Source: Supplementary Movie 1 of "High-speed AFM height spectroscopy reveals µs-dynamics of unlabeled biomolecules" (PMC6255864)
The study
The authors develop faster HS-AFM measurement modes (line scanning, and height recording at a fixed point) and use them to study unlabelled annexin-V, a membrane-repair protein, on model membranes. There are no cells: annexin-V purified from human placenta is added with calcium to a supported lipid bilayer (DOPC/DOPS 8:2) on mica, in buffer.

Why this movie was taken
It is ordinary HS-AFM imaging of the assembled two-dimensional p6 crystal. Annexin-V is present as trimers: two-thirds (p6 trimers) form a honeycomb, and one-third (non-p6 trimers) sit in its openings, on the 6-fold axes. Single panel, top view, no label or fluorescence; colour reports height (full colour scale 1 nm; brighter is taken to mean higher). Image size is stated as 120 nm, acquisition as 1 s (taken to be per frame); 18 frames. No clock or scale bar is visible in the frames supplied. The fast scan axis is horizontal in this setup.

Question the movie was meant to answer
How do the non-p6 trimers and the surrounding honeycomb look from frame to frame, and does either change over time?

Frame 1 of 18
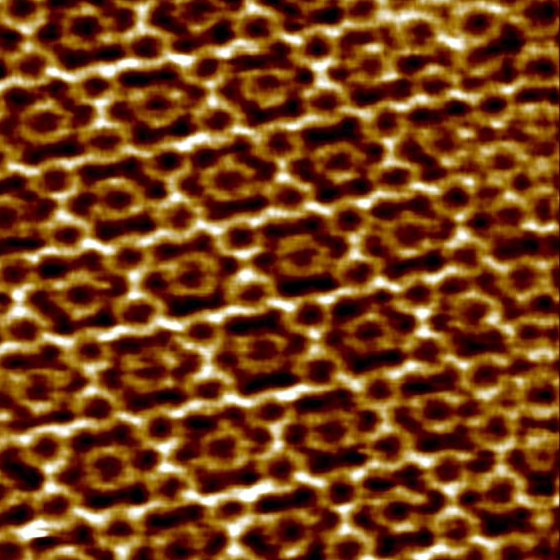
Annexin-V is a soluble protein that binds membranes when calcium bridges it to negatively charged lipids, here the phosphatidylserine of the supported bilayer. Bound molecules form trimers, and the trimers pack side by side into a two-dimensional crystal. In cells, such a lattice is thought to brace the edges of a membrane tear while it reseals. In this p6 lattice, two-thirds of the trimers hold one another in a honeycomb; the remaining third sit in its openings, where neighbours should hold them less firmly. The movie asks whether those enclosed trimers behave differently from the framework over seconds.

The crystal is already assembled. The p6 trimers appear as small rings around a low centre, joined into a continuous framework that stands highest where neighbouring trimers meet. Nearly every clearly resolved opening holds a non-p6 trimer, seen as a lower, fainter ring separated from the framework by a deep moat. Many of these rings look rounded or smeared rather than three-lobed, probably because the trimer rotates or takes several orientations during the scan, though tip blurring could contribute. The lattice looks less regular toward one side, which may be local disorder or scan distortion; one frame cannot show whether anything moves.

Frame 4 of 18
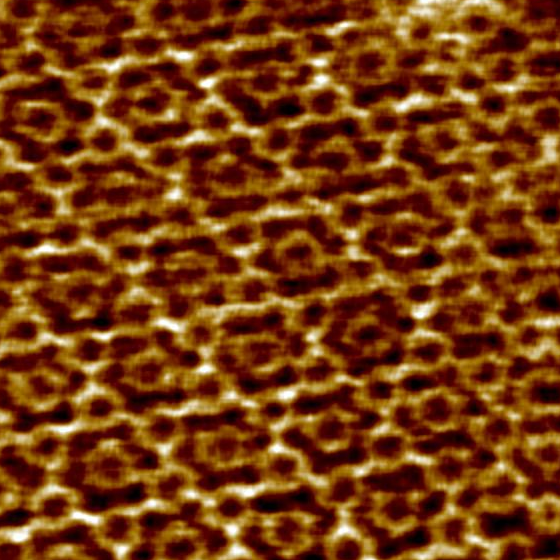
The honeycomb holds its arrangement over about three seconds, while the non-p6 trimers inside it keep changing appearance. The p6 trimers and their junctions stay in the same lattice positions, as expected where each trimer is held by contacts with its neighbours. The enclosed trimers remain in their openings, but their outlines differ from frame to frame: one that was broken into streaks along the fast scan axis at the start now shows as a fuller ring, and others have become blurred or incomplete. Such changes fit trimers that turn, or shift slightly, within the roughly one second taken by a scan, kept in place by calcium and lipid but with few lateral contacts. No single rotation step can be followed at this rate.

The framework now looks fainter and more broken, but p6 and non-p6 trimers lose contrast together across the field, so weaker tip tracking or a changed tip is likelier than the crystal coming apart.

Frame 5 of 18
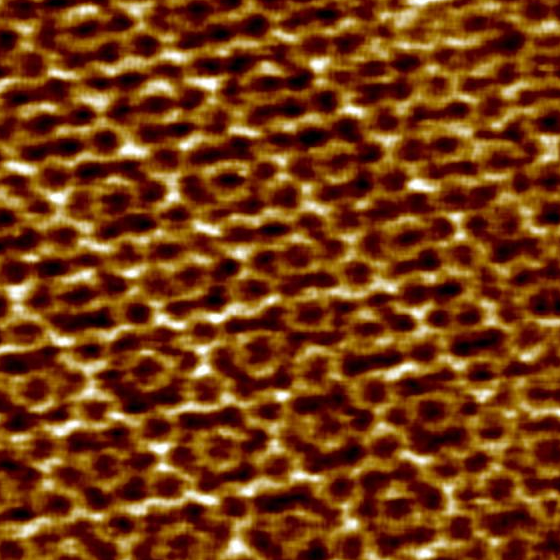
One p6 trimer in the ordered interior lets go of its neighbours within this second. The junction joining it to one neighbour, high in all four earlier scans, is now a low gap, and its other two contacts sink too. It stays in its lattice site as a separate, rounder ring, much like an enclosed trimer, while nearby p6 contacts hold. It has probably turned out of register with its neighbours, perhaps nudged by the tip while tracking is poor; one scan cannot show whether this lasts.

The non-p6 trimers change again, and neighbours do not change together. In two adjacent openings, trimers that were streaked or faint now show as fuller rings around a deep centre, and the framework junction between them stays in place. Close by, another has lost definition except for a high arc along one edge. This fits each trimer turning or wobbling in its own opening, though tracking errors could contribute. None visibly leaves.

Framework contrast has not yet recovered, and toward one edge both trimer classes are drawn out along the fast scan axis, so shapes there say little about motion.

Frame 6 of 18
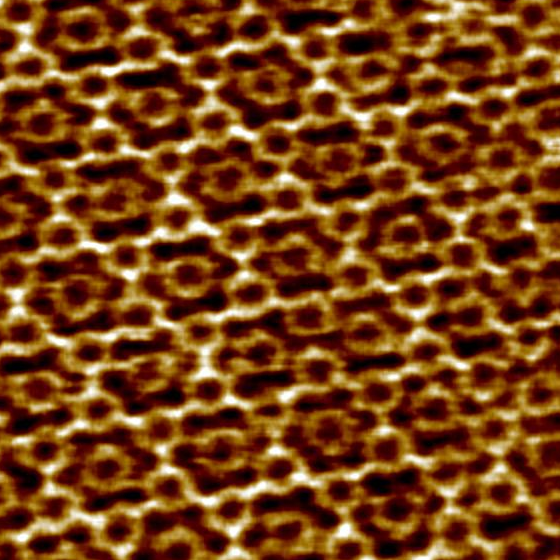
The p6 trimer that let go in the interior is still detached a second later: a low gap separates it from one neighbour, its other two contacts stay weak, and its ring has lost its three-lobed outline. Framework contrast has recovered in this scan, so poor tracking explains the gap badly. The trimer has probably turned out of register in its own site. The rest of the interior honeycomb keeps its contacts, so a single loosened member does not unravel the lattice.

The non-p6 trimers keep changing. The two that had sharpened now look broken or uneven, yet the junction between them is still high. Elsewhere, faint or drawn-out trimers now show as rounded rings, each inside its own moat. Because the framework is well resolved, this fits weakly held trimers turning or wobbling while the tip crosses them, though tip forces may contribute and no rotation step is resolved.

The region drawn out in the previous frame has regained regular p6 rings, so that stretching was most likely a scanning effect. Along another side the lattice remains less distinct.

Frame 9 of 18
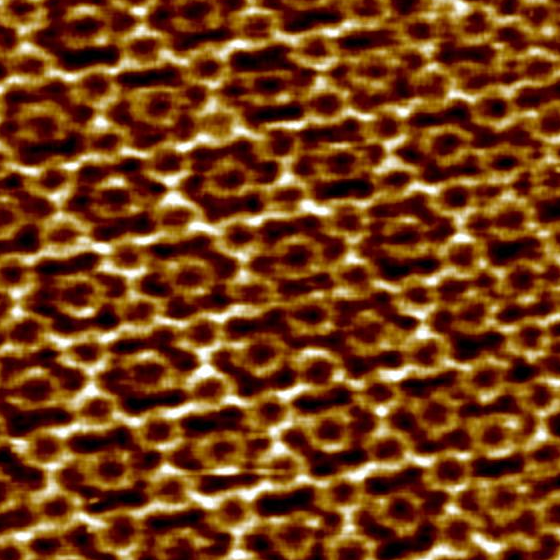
The detached p6 trimer stays out of contact for all three of these scans, as a separate ring in its own site, so its release is a lasting state, not a single bad scan. The rest of the interior honeycomb keeps its contacts, while the non-p6 trimers keep changing form: several broken or smeared ones now show as full rings, and others have become flattened or mottled. These changes run both ways without building up, which fits trimers sampling different orientations.

Contacts are also being exchanged at the irregular side. There, a contact joining two trimers, high in all eight earlier scans, gives way within one scan to a deep moat, and the trimer on one side of it looks fainter, more like an enclosed trimer. Farther along the same side, a contact that was missing in the early scans has been present for the last three. Trimers at this boundary probably turn in place and gain or lose contacts, although tip push remains possible. One core p6 ring has also filled in, but its neighbours hold position, so this is probably imaging noise.

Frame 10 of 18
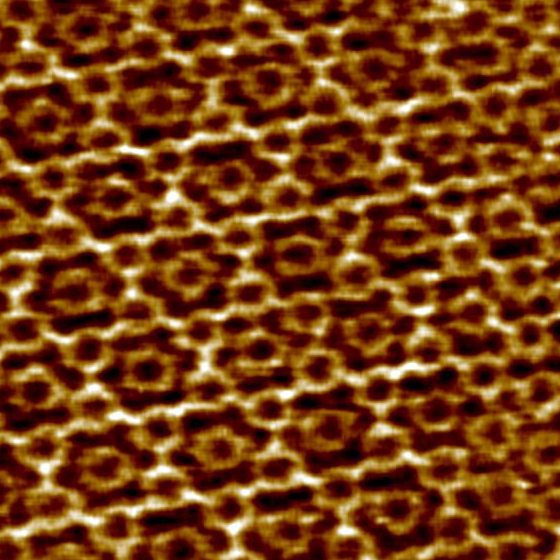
Two sites hold the changes of the previous scans while the rest of the framework stays in register. The detached p6 trimer in the interior is still separated from its neighbour by a dip in height, and the contact that gave way at the irregular side is still a low gap one scan later. That makes a single tracking error less likely there and favours a real rearrangement, in which one trimer has probably turned away from its partner.

The non-p6 trimers change form again, in both directions. One enclosed trimer that was broad and incomplete is now a compact ring around a deep centre, and another that had been flattened has opened into a full ring. Meanwhile two that were clear rings have become smeared or faint, although the p6 junctions around them hold. This again fits each one turning or wobbling in its own opening, though tip force and line-by-line noise could contribute. No trimer visibly leaves its opening.

The core p6 ring that had filled in shows a low centre again, which supports imaging noise, not a structural change.

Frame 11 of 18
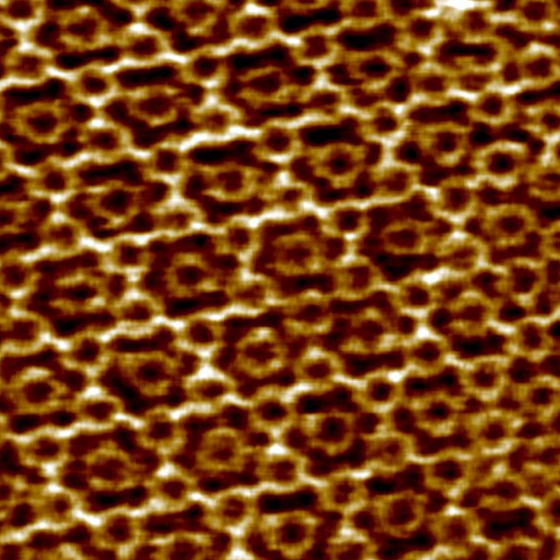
The contact lost at the irregular side has re-formed: a high junction again joins the two trimers there, after two scans as a gap. That shows the break was reversible, as expected if a trimer turns away from its partner and back without leaving the membrane. In the interior, the detached p6 trimer is still out of contact, while the remaining honeycomb holds.

The non-p6 trimers again change form independently. One that had been flattened into two parallel streaks is now a small closed ring, and its neighbour one opening away has gone from a clear ring to a faint, filled-in shape. All stay in their openings, which still fits turning or wobbling faster than a scan can follow.

Blurring is not unique to the enclosed trimers, though. A p6 trimer next to the irregular side has lost its clear ring, yet the high contact joining it to its neighbour persists. Scan noise or tip force therefore probably affects both classes, and whether contacts persist separates held from loosened trimers better than ring sharpness does.

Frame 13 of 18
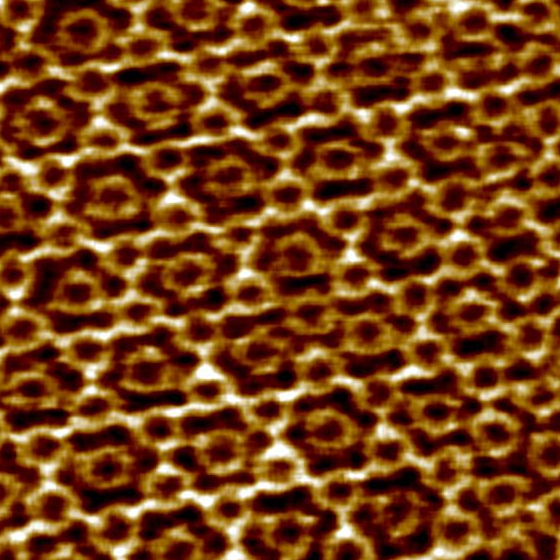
The contact at the irregular side stays joined for one more scan and then gives way again, leaving a low gap between its two trimers. It has now broken, re-formed and broken, so this pair probably switches between touching and separated orientations over seconds. The detached p6 trimer in the interior remains out of contact, and the honeycomb around it stays in register.

The non-p6 trimers keep changing form. In one opening, a ragged ring flattened along the fast scan axis and then opened into a broad, full ring inside a wide moat. The enclosed trimer beside it, toward the ordered interior, first became a compact ring around a deep centre, then turned irregular and partly filled in. The p6 contacts framing both persist. These opposite changes still fit trimers that turn or wobble separately; the broad ring is probably an average over several orientations.

The p6 trimer that had blurred beside the irregular side is a clear ring again with its high contact intact, so that blurring was probably scan noise, not loosening.

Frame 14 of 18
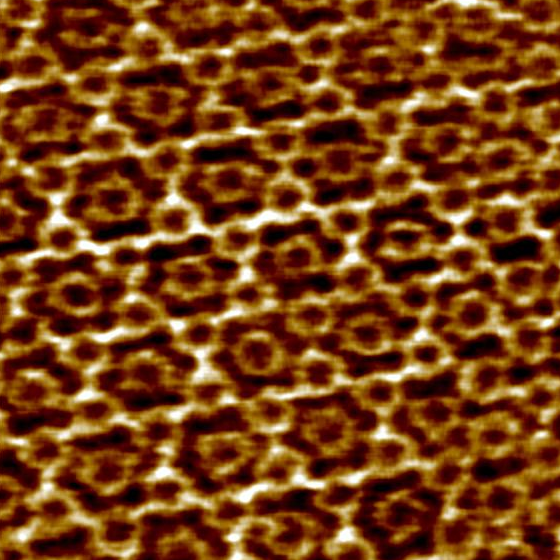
The non-p6 trimers change form again within a second, each staying in its own opening. Near the middle of the crystal, one enclosed trimer that had been ragged and flattened is now a full, round ring, with a high junction on one side and the detached p6 trimer close by on the other. A neighbour has gone the other way, from a clear ring to a flatter, fainter one, and another has narrowed from a broad ring to a compact one. These differing changes still fit trimers that turn or wobble independently.

The detached p6 trimer has now been out of contact for ten scans without leaving its site, so binding to lipid through calcium, or the surrounding cage, is probably enough to keep it there. The contact at the irregular side is also still open. Elsewhere, some junctions look higher or lower than a second ago but stay joined, so a change in height alone is not a sign of a contact forming or breaking; an open gap lasting several scans is better evidence.

At one edge, both trimer classes have lost definition together, so the blurred rings there are more likely poor tracking than motion.

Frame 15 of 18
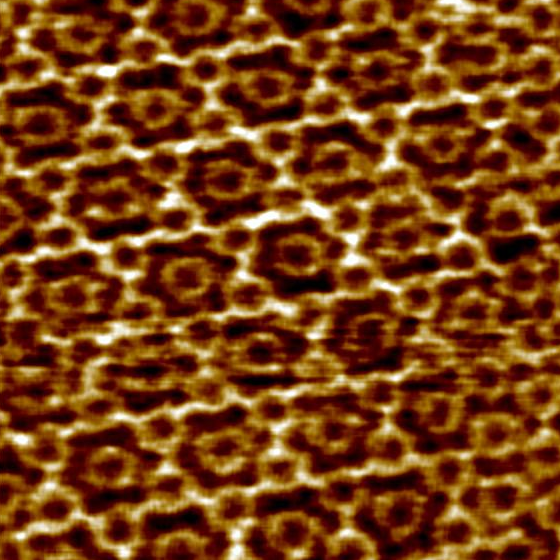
The detached p6 trimer has rejoined the honeycomb within this second. The junction to its neighbour is high again where ten scans had shown a gap, its other two contacts have risen with it, and its three-lobed orientation matches the one it had at the start. It has probably turned back into register. A band streaked along the fast scan axis crosses part of the site, so the tip may have nudged it or distorted the view, but two of the three restored contacts lie outside that band.

The non-p6 trimers change in both directions again. Near the middle of the crystal, two that were uneven rings are now full, round rings inside clear moats. Another, toward the irregular side, goes from a compact, flattened ring to a diffuse one, although the high junctions on either side persist; p6 trimers beside it have also lost outline, so scan noise may contribute.

In the streaked band a previously high junction fades, so the enclosed ring that flattens there is weak evidence of motion. The edge that was blurred shows clear rings in both classes again. At the irregular side the broken contact remains open.

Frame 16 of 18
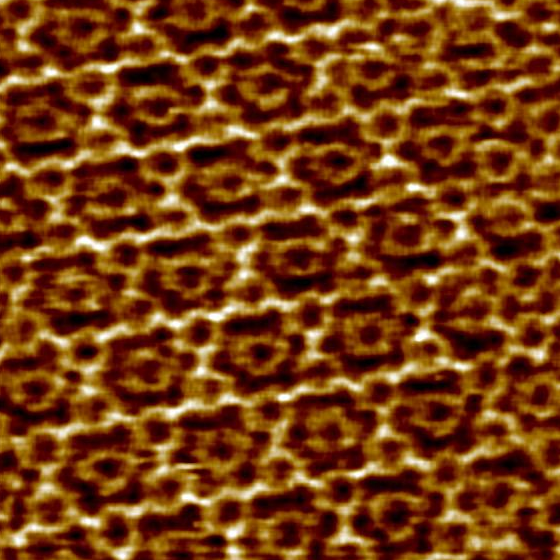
The rejoined p6 trimer keeps all three contacts in this scan, now free of streaking, so its return to the framework was not an artefact of the disturbed band. The interior honeycomb is again fully joined around it, while the contact at the irregular side stays open.

The non-p6 trimers trade definition again within a second. Near the middle of the crystal, an enclosed trimer that was a full, round ring is now flatter and fainter, while its neighbour toward the irregular side goes from diffuse and incomplete to a compact ring around a low centre. The junction between them persists but looks lower, and a p6 trimer beside it has lost some outline, so scan noise or tip force may add to the change. Opposite changes in adjacent openings still fit trimers turning or wobbling separately, with one scan blending several orientations.

In the band that was streaked a second ago, p6 rings and the faded junction have returned, along with full enclosed rings. The streaking was therefore most likely poor tracking, and recovery of those enclosed rings says little about motion.

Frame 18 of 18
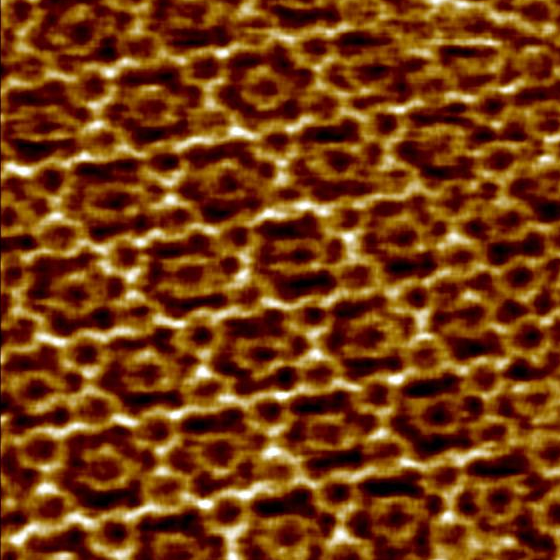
The non-p6 trimers keep changing form over these last two seconds, each within its own opening, while the honeycomb holds. Toward the irregular side, one enclosed trimer goes from a compact ring to a flattened, partly filled shape, then to a broad, diffuse ring. The next one passes through a broad, mottled form before returning to a compact ring around a deep centre, and a third sharpens into a full ring, then flattens. The p6 junctions between them persist, so these reversals still fit separate turning or wobbling, with some contribution from scan noise or tip force.

The p6 trimer that had let go keeps its restored contacts to the end, so lateral contacts lock the framework strongly but not permanently. At the irregular side the broken contact stays open, as it has for the last six scans.

Across the movie, the enclosed trimers show no build-up toward one form, and none visibly leaves its opening. Whole images at one per second support mobility but cannot give its rate or step size; that needs faster measurement.

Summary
Annexin-V binds phosphatidylserine through calcium, forms trimers, and packs them into a two-dimensional p6 crystal, already assembled when the movie starts. The p6 trimers form a honeycomb, probably locked by lateral contacts. The non-p6 trimers sit in its openings, probably held mainly by calcium and lipid.

Taking one second per frame, the honeycomb keeps its positions from 0 to 17 s, but not every contact. One p6 trimer in the ordered interior loses its contacts between 3 and 4 s, stays in its site as a rounder, separate ring for ten scans, and rejoins by 14 s. On the less regular side, one contact is high until 7 s, open at 8–9 s, joined at 10–11 s and open again from 12 s; another forms at 6 s.

The enclosed trimers alternate between full, compact, flattened and smeared rings throughout, often in opposite directions in neighbouring openings, without building up toward one form. None visibly leaves its opening. Faint or streaked scans (3–4 s, 13–14 s) affect both trimer classes and recover, so they are most likely tracking losses.

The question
The movie answers the question partly. The honeycomb appears as small p6 rings joined at high junctions. It is steady from frame to frame, and apart from the one interior trimer, each interior p6 trimer keeps its three lobes pointing the same way. The non-p6 trimers appear as separate, fainter rings inside moats. They stay in their openings, but averaged over the movie their lobes largely cancel, leaving a nearly round ring. That is the best evidence that they turn; frames 6, 11 and 14 show the changing rings beside persisting junctions. Other work reports two preferred orientations 60° apart (PMC13088367).

Single-scan changes are weaker evidence, because the height of p6 rings fluctuates about as much, so noise or tip force contributes. Whole scans at one per second cannot give the rate or step size. The framework does change in one place: a p6 trimer lets go (frame 5) and returns (frame 15).

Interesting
First, a p6 trimer inside the crystal lost its contacts for about ten seconds and then regained them, without its neighbours coming apart. The change is clear; that it turned out of register is a guess. Both steps coincide with disturbed scans, so the tip may have caused them. Repeating at several tip forces, with many more trimers, would test this.

Second, contacts on one side break and re-form, while some gaps there stay open in nearly every scan. That side may be a fixed boundary where trimers have fewer partners. The switching is clear, the boundary less so. Wider, low-force imaging could test it.

Third, nearly every clearly resolved opening stays occupied for 17 s, and the detached p6 trimer also stayed in place. Lipid binding or the surrounding cage may retain them. Exchange for an identical trimer between scans would be invisible. Lowering calcium or phosphatidylserine, or adding distinguishable annexin-V, could separate these.

